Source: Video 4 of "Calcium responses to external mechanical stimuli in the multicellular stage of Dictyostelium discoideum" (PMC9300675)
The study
The authors image cytosolic calcium in the social amoeba Dictyostelium with genetically encoded sensors, from starved single cells through aggregation, mounds and slugs, and also test mechanical stimulation at the slug stage.

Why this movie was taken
It is part of the basic description of calcium at successive developmental stages; this one is early aggregation, before streaming. Starved cells, apparently wild type (AX2; the legend names no mutant), express the calcium sensor GCaMP6s (green, brighter when calcium rises; thicker tissue can also look brighter). No stimulus is mentioned. Single fluorescence panel, epifluorescence microscope. The printed clock, read as min:s, runs from 00:00 to 30:00. The legend says 10 s intervals, but 121 frames over 30 min means about 15 s per frame. The legend gives the scale bar as 50 µm; this is uncertain, as the cells look small for it.

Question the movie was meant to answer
How does the calcium signal behave over time and across the cell population during early aggregation?

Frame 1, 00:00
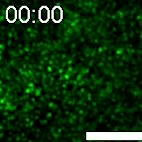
These are starved Dictyostelium amoebae that have stopped feeding and begun to cooperate, but have not yet formed streams. In other work, starved cells secrete cAMP in pulses every several minutes; neighbours detect it through the receptor cAR1, release more cAMP, then adapt while phosphodiesterase clears the signal, so waves relay through the population and guide chemotaxis. cAMP also triggers a brief rise in cytosolic calcium, through entry across the plasma membrane and probably release from stores such as the ER; cells lacking the IP3-receptor-like protein IplA lose this response [PMC13696953]. Pumps then restore the low resting level. GCaMP6s reports that rise, so the movie asks whether calcium pulses arise cell by cell or are shared across the population, and whether they repeat.

At the start, the cells form a dense, fairly even carpet with no streams or mound, but calcium does not look even across it. Cells in a broad region running from one side toward the middle are together about half as bright again as those on the opposite flank, with scattered brighter cells and small clusters inside it. They could be sharing a passing wave, but more sensor or overlapping cells in that region would look the same; a single frame cannot separate these, and only their change over time will.

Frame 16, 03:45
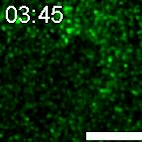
The cells are sharing their calcium rise as a travelling wave: it sweeps from one side of the population to the other within about two minutes, and cells behind it dim. One end of the active zone then turns back toward the starting side, so by 03:45 it wraps around a quiet area, with its brightest cells nearest that side. This could be an early rotating wave, but a curved front or a second source would look similar until the path closes.

The activity crosses many cell diameters faster than amoebae crawl, so cells are handing on a signal rather than carrying it. That signal is probably relayed cAMP, which this sensor does not report. The dim wake fits cells pumping calcium back down and becoming temporarily refractory, which would keep the wave moving forward. The bright region at 00:00 dims as the front leaves it, so its cells were already part of this wave rather than simply carrying more sensor.

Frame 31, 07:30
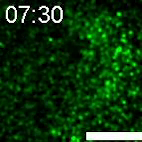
The calcium wave is now rotating: over this interval activity passes counterclockwise around a pivot within the population, lighting each sector in turn. The starting flank, bright at 00:00, fires again from about 05:00 to 05:45, and by 07:30 the front is back in the opposite flank it first crossed at 01:30–02:00. The path has closed, which favours the rotating wave I raised earlier over a simple curved front from a distant source, though one turn does not show that it will persist.

One circuit takes roughly five and a half minutes. Cells dim after the front passes and rise again when it returns, so the same region recovers enough to respond within that time. A rotating wave can sustain itself without a pacemaker cell, because its front keeps meeting cells that have just left their refractory period. In other work, cAMP spirals in Dictyostelium behave this way, with turns of about this length early in aggregation [PMC10027319], so relayed cAMP is probably driving this calcium rotation.

The opposite flank is modestly brighter on this pass than on the first, perhaps because more cells respond, but two passes cannot establish a trend. No streams have formed.

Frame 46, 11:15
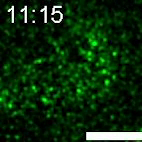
The cells carry the calcium wave through about three-quarters of another counterclockwise turn, so the rotation is persisting. Activity passes from the flank lit at 07:30 to the far edge by about 08:45, then crosses the quiet half between 09:30 and 10:30. By 11:15 it forms an arc from that half's opposite side through the middle, not yet back to its 07:30 position. The arrangement matches 06:15 best, so this turn takes about five minutes, probably a little less than the first.

Near the pivot the active cells stay close to the centre, while the outer arm moves outward and leaves the field. That is what a spiral wave does, and it weakens the alternative of separate distant sources. Cells behind the front dim within a minute or so, consistent with calcium being cleared well before the next pass; relayed cAMP remains the probable driver.

The front is patchy, so neighbours probably differ in response size or sensor level. The cells still form no streams.

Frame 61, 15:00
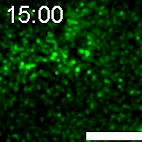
The cells complete about three-quarters of another counterclockwise turn, so the spiral is sustaining itself. By 12:00 the calcium front has gathered into an arc on the flank opposite the starting side, then spreads outward while its inner end climbs around the pivot. Activity there fades by 13:45, and by 15:00 the front has crossed to the other flank and curls back under the pivot. It looks most like 10:15, which gives a period just under five minutes.

Calcium in the flank's cells is high for only about a minute, so most of each cycle is recovery. The inner end of the front passes a small patch that remains dark while its neighbours cycle, perhaps a cell-free gap or unresponsive cells; GCaMP6s alone cannot say which. Such a gap could pin a spiral, but at 14:45 cells on both sides of the patch are already bright, so the front passes over it rather than circling it, and the turning point probably lies just above.

Some active cells near the pivot lie in short elongated groups beside dark gaps at 14:15–15:00. This may be early clustering, but uneven firing would look similar, and I still see no clear streams.

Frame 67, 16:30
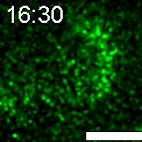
The cells carry the spiral onward for roughly a third of a turn, relaying the calcium rise between neighbours rather than transporting it. The arm that lay across the starting flank at 15:00 sweeps around below the pivot, leaving those cells dimmer. Its inner part climbs past the pivot and by 16:30 starts to bend over the top. From 16:00 the opposite flank fires as a strong arc, much as it did from about 11:15, which supports a period just under five minutes.

A few cells just below the pivot show the relay: they stay almost in place, are bright for about a minute, then fade while cells farther out light up. Relayed cAMP probably recruits each new group as those behind become refractory.

The elongated groups I noted at 15:00 lose their brightness as the front leaves, so uneven firing may explain them; dimming alone cannot rule out clustering. I still see no streams.

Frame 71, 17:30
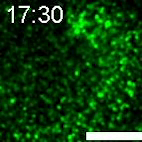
The cells carry the spiral another step: its inner end turns counterclockwise over the top of the pivot while its outer arm spreads away from it. The compact arc that fired on the far flank at 16:30 has broken into scattered active cells farther out by 17:30, and the cells it crossed have dimmed. On the starting flank, the last active group of the previous arm has also faded.

A pair of cells just ahead of the arc shows the relay well: they hold their place, stay bright from 16:30 to 17:00, then fade as cells beyond them light up. Calcium therefore rises and clears within about a minute per cell, while cAMP probably carries the signal outward.

A cluster near the inner end stays bright longest, perhaps from crowding or stronger responses. If the bar were 50 µm, the front would cover only about 25 µm per minute, far below the roughly 400 µm per minute of spiral waves elsewhere [PMC5874059]; a bar nearer 500 µm would fit better, so the stated scale is doubtful. There are still no clear streams.

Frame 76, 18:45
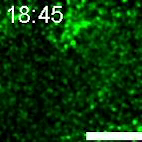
The cells have carried the spiral over the top of the pivot and started it down the other side, while the arm's wake returns to low calcium. The inner end reaches the edge of the persistently dark patch: cells on its far side, quiet at 18:00, brighten by 18:30–18:45, and the starting flank's upper cells light up with them. Those cells last began to light near 14:00, so they are re-entered after about four and three-quarter minutes.

The opposite flank dims cell by cell, mostly by 18:30, as its outer arm leaves the field. The fading cells mostly hold their positions, so calcium is probably being pumped out of the cytosol while the cells pass into a refractory state.

One group above the pivot breaks the pattern. It stays bright throughout and by 18:30 extends backward, into cells the front had already passed. Crowded or overlapping cells, or prolonged calcium near the spiral tip, could explain this; if it stays bright through the coming quiet phase, crowding becomes likelier. No streams have formed.

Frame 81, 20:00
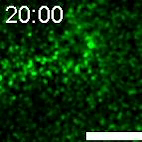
The cells carry the spiral down the starting flank and under the pivot. The calcium front leaves the cells above the pivot, spreads through the flank by 19:30, and by 20:00 forms a ragged arc curling around the dark patch. Its inner end is already climbing the opposite side, where a compact group brightens from 19:45. The flank is active in much the same way as at 15:15, which again suggests a period of about four and three-quarter minutes.

The group above the pivot has faded to a dim haze by 20:00, so crowding alone did not make it bright. Prolonged calcium near the spiral tip is now likelier, though the haze is brighter than in earlier quiet phases, so overlap has probably added to it.

Several cells below the pivot are dim at 19:00, then brighten in place and remain active at 20:00, as expected when relayed cAMP, rather than cell movement, advances the wave. Short rows of active cells separated by dark gaps cross the flank, but they could simply reflect patchy firing along the front; I see no clear streams.

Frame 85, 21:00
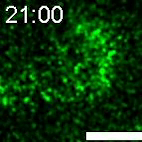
The cells carry the spiral up the flank opposite the starting side, and its inner end is beginning to turn over the pivot. The compact group active there at 20:00 recruits cells above and outside it, and by 20:45–21:00 these form a strong, patchy arc. This closely repeats the pattern of 16:15, giving a period of about four and three-quarter minutes. Meanwhile the outer arm advances away from the pivot across the starting flank, and the cells behind it dim, probably as calcium is cleared and they become refractory.

The group above the pivot, only a dim haze at 20:00, brightens again from 20:45. Its cells therefore recover and respond each cycle, which further weakens crowding alone as the reason it shines.

One small group just below the dark patch holds its place and stays bright from 20:00 to 21:00 while its neighbours fade. My estimate of about a minute per cell therefore does not fit every cell; prolonged calcium near the tip, higher sensor expression or overlap could explain this exception. I still see no streams.

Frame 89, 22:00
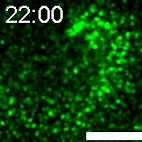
The cells now carry calcium along what looks like one continuous spiral arm: it runs from above the pivot, out along the flank opposite the starting side, and into a sparser band below. That supports a single rotating source. The flank's compact arc moves outward and by 22:00 has loosened into scattered active cells, leaving dimmer cells nearer the pivot. The same break-up was seen from about 17:15, again giving a period of about four and three-quarter minutes.

The group above the pivot strengthens steadily and by 22:00 extends toward the starting flank, so the inner end is turning over the top on schedule. A second group just inside the arc is also bright from 21:45, when most cells around it have faded. Prolonged calcium near the tip or closely packed cells could explain both.

The small group below the dark patch that I thought exceptional dims by 21:30, so constant high expression or overlap alone is unlikely; one spot there is bright again at 22:00, too brief to interpret. I see no streams.

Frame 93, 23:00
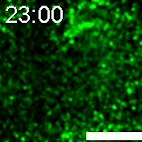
The cells bring the inner end of the spiral over the top of the pivot and begin relaying it down the starting flank, while its outer arm leaves the field. A spot beside the pivot lights by 22:45, and by 23:00 cells next to the dark patch and on the upper starting flank brighten too. This resembles 18:15, so the period is still about four and three-quarter minutes. The opposite flank dims cell by cell, probably as calcium is cleared during recovery.

The second group I flagged inside the arc has largely faded by 22:15, and the spot below the dark patch by 22:30, so neither shows lasting calcium elevation.

The group above the pivot stays bright and again extends backward by 23:00, as it did near 18:30. That repeat favours a local property, such as prolonged calcium near the spiral tip or dense packing. It now includes elongated strands that could be cells lining up, but synchronous firing of neighbours would look alike; I cannot yet call them streams.

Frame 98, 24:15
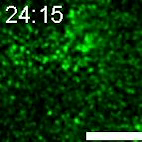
The cells relay the inner end of the spiral from above the pivot down beside and beneath the dark patch, while the starting flank fires farther out. Cells beside the pivot brighten from 23:15, peak around 23:30–23:45 and fade by 24:15, as the outer starting flank and cells below the pivot take over. By 24:15 these active cells form a ragged arc, with a compact group already bright on the opposite side. This closely matches 19:30, so the period is about four and a half to four and three-quarter minutes.

The opposite flank is mostly dim by 23:30, probably because its cells have cleared calcium and are recovering before the arm returns.

The strand-like group above the pivot breaks up and fades to haze with a few bright spots. Its recurring rise and fall supports local tip activity over crowding alone, and synchronous firing probably explains much of the strand shape I noted at 23:00. The haze it fades to, however, is brighter than in any earlier quiet phase, so cells are probably also gathering there. Some alignment could remain unseen in dim cells, but no streams are clear.

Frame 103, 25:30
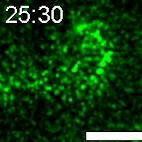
The cells relay the spiral up the flank opposite the starting side, and its inner end begins turning over the pivot. The compact group there expands until about 25:00; its outer neighbours then fire while its middle dims, leaving by 25:30 a curved front of active cells. This fits relayed cAMP recruiting rested cells ahead while those behind clear calcium and become refractory. The outer arm meanwhile moves away from the pivot below the starting flank, leaving dimmer cells behind. The group above the pivot re-brightens from about 25:00, so the pattern resembles 20:45, a little over four and a half minutes earlier.

A spot below the dark patch again stays bright throughout, as a small group there did from 20:00 to 21:00, although it had dimmed in between. That recurrence suggests prolonged calcium close to the tip, or cells with stronger responses. The patch itself stays darker than its surroundings while cells on its rim light up, but they do not fire in turn around it, so it is probably not the spiral's turning point. The active cells now form short chains, but a narrow front would look the same, so I still cannot call them streams.

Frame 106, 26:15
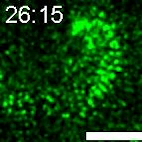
The cells relay the spiral outward along the flank opposite the starting side while its inner end strengthens over the pivot. The flank's compact arc loosens by 26:00 into separate active cells farther out, and the arm below the starting flank also advances, leaving dimmer cells behind. This closely matches 21:30, so the period is now a little over four and a half minutes.

The group above the pivot brightens steadily and extends toward the starting flank. A small group just inside the arc lights at 26:15, much as one did near 21:45, so these cells may repeatedly respond late or near the tip. The spot below the dark patch fades by 26:00, so its calcium was prolonged rather than permanently high.

Several active flank cells look elongated roughly along lines from the pivot. In other work, cells polarize toward incoming cAMP waves, so this may be chemotactic alignment, but touching neighbours could look similar at this resolution. I see no clear streams.

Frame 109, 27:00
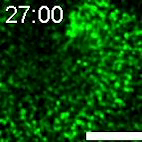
The cells are relaying the outer arm of the spiral away from the pivot while its inner end reaches the starting-flank side of the group above it. On the opposite flank, the compact arc holds until 26:30, then dims and breaks up as cells farther out light, leaving scattered active cells by 27:00; the arm below also advances outward. Cells left behind are probably clearing calcium and becoming refractory, while relayed cAMP recruits rested ones ahead.

The group above the pivot stays bright and spreads outward and toward the starting flank, with a faint extension toward the dark patch. That flank remains quiet, as near 22:15, so the period is a little over four and a half minutes.

The small group inside the arc briefly looks ring-like, then largely fades, so its calcium rise was transient too. Cells newly lit farther out are again elongated roughly along lines from the pivot. That modestly supports chemotactic alignment, though touching neighbours remain possible and no streams are clear.

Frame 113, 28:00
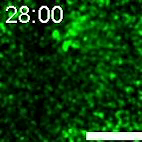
The cells hand the inner end of the spiral down from the group above the pivot to the rim of the dark patch, while its outer arm leaves the field. The faint extension seen at 27:00 strengthens by 27:30, and by 27:45–28:00 compact groups beside the pivot and on the patch's rim are bright; the upper edge of the starting flank is also lighting. The arrangement matches 23:15, so the period is about four and three-quarter minutes.

The group above shrinks to a hazy oblique band as most of its cells dim. On the opposite flank, cells fade from the inside outward, probably clearing calcium and becoming refractory. Farther out, a curved group brightens by 27:15 and fades by 28:00, while cells beyond it light by 27:45 as chains around dark gaps, as expected of relay into rested cells. The chains suggest end-to-end contacts, but chance spacing around cell-free gaps would look similar, and no streams are clear.

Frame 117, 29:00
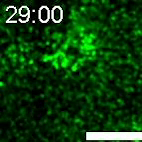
The cells relay calcium around the dark patch on both sides, while the starting flank fires farther out. The groups beside the pivot hold their places and fade by 28:45, having been bright for about a minute, as cells below the patch light from 28:30 and join into a ragged arc by 29:00. Meanwhile the last outer cells of the previous arm dim, probably because they have cleared calcium and become refractory. This arrangement last appeared near 24:15, so the period is a little over four and a half minutes.

The compact group on the opposite side lights by 28:30, before the lower arc reaches it. Activity first extends toward it along the patch's upper rim at 28:15, so the front again passes over the patch rather than circling it, and the turning point probably lies above its upper edge. Unseen cells in the patch, or cAMP diffusing across the gap, could also contribute.

On the opposite flank, quiet cells still form faint streaks roughly along lines from the pivot, so the elongation I saw at 26:15–27:00 is not only a product of synchronous firing. The branched arc below the patch suggests touching cells, but it could simply be the front; no clear streams.

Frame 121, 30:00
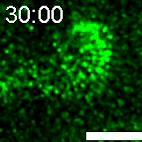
The cells carry the spiral up the flank opposite the starting side and over the pivot. The compact group there recruits outer neighbours from 29:15, and the group above the pivot brightens strongly from 29:45. By 30:00 they form one arc, continued by scattered active cells below the pivot toward the starting flank. Beneath the dark patch, an elongated cell or pair stays in place and fades by 29:30 while cells farther out light up, so relayed cAMP probably recruits rested cells as those behind clear calcium.

The arc closely repeats 25:30, so the last turn takes about four and a half minutes, against about five and a half for the first. In other work, cAMP spirals also speed up as aggregation begins [PMC10027319].

Over the movie, then, calcium rises are brief in most cells but coordinated across the population as a persistent rotating wave that gradually quickens. Cells near the pivot also brighten from turn to turn, in their quiet phases as well as at their peaks, which suggests gathering more than stronger calcium responses. No clear streams have formed. Whether cAMP drives the spiral, this sensor alone cannot settle.

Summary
Starved Dictyostelium cells raise cytosolic calcium briefly and together, as a travelling wave that forms a self-sustaining spiral. In other work, cells relay pulses of cAMP: each cell detects it, releases more, and then becomes refractory. Such a relay probably drives these calcium rises, since the activity outruns the cells, many of which brighten and fade nearly in place, but GCaMP6s does not report cAMP.

At 00:00 a wave is already passing: cells on one side are high in calcium. It sweeps across the population, and by 03:45 it curves around a quiet area. The starting flank fires again by about 05:00–05:45, closing the path. The wave makes about six counterclockwise turns by 30:00, and they quicken, from about five and a half minutes for the first to about four and a half for the last. Near the pivot the front turns tightly while its outer arm spreads away. Most cells stay bright for about a minute and recover before the next pass. No clear streams form, so the rotation precedes visible streaming here.

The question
Calcium rises and falls repeatedly, and the rises are coordinated across the population as a rotating wave rather than occurring independently in each cell. The movie answers this clearly for this one field. The curved front at 03:45 and its return to the opposite flank at 07:30 show the rotation; the matching arcs at 11:30, 16:15, 21:00, 25:30 and 30:00 show that it persists, and the dim intervals between them show recovery. Cells lacking IplA, in the same study, aggregate without clear calcium waves, so the spiral here is unlikely to be cell movement or thickness alone.

It answers only partly for single cells. Responses are patchy and some cells near the pivot stay bright for up to about two minutes, but I could not track each cell or say what fraction respond. It does not show what starts the spiral or drives the calcium rise.

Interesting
1. The spiral speeds up while its front slows by about a fifth, so successive arms lie about a third closer together. In other work, cAMP spirals in this species also rotate faster, from 5.5 to 3.5 min, as their waves slow and aggregation begins [PMC10027319]. I am confident of the change in timing, less so of its cause. A cAMP sensor imaged alongside calcium, over the following hour, would show whether both shorten together.

2. Cells near the pivot become about twice as bright over the movie, in their quiet phase as much as at the peak, while cells farther out change much less. From about 26:15 cells on one flank also look elongated along lines from the pivot, even when dim. Gathering and early polarization fit both better than stronger calcium responses; cells lacking IplA also brighten as they gather. A rise in resting calcium remains possible, and the elongation is weak at this resolution. A calcium-insensitive reference protein and a sparse membrane marker would separate these.

3. The spiral turns beside a persistently dark patch, but not around it: the front passes both sides of the patch almost together, and the turning point lies just above its upper edge, shifting slightly away over the movie. The patch could be a cell-free gap that lies near the centre by chance, or that helped start the spiral. Transmitted light would show whether cells are there; making artificial gaps would test pinning.

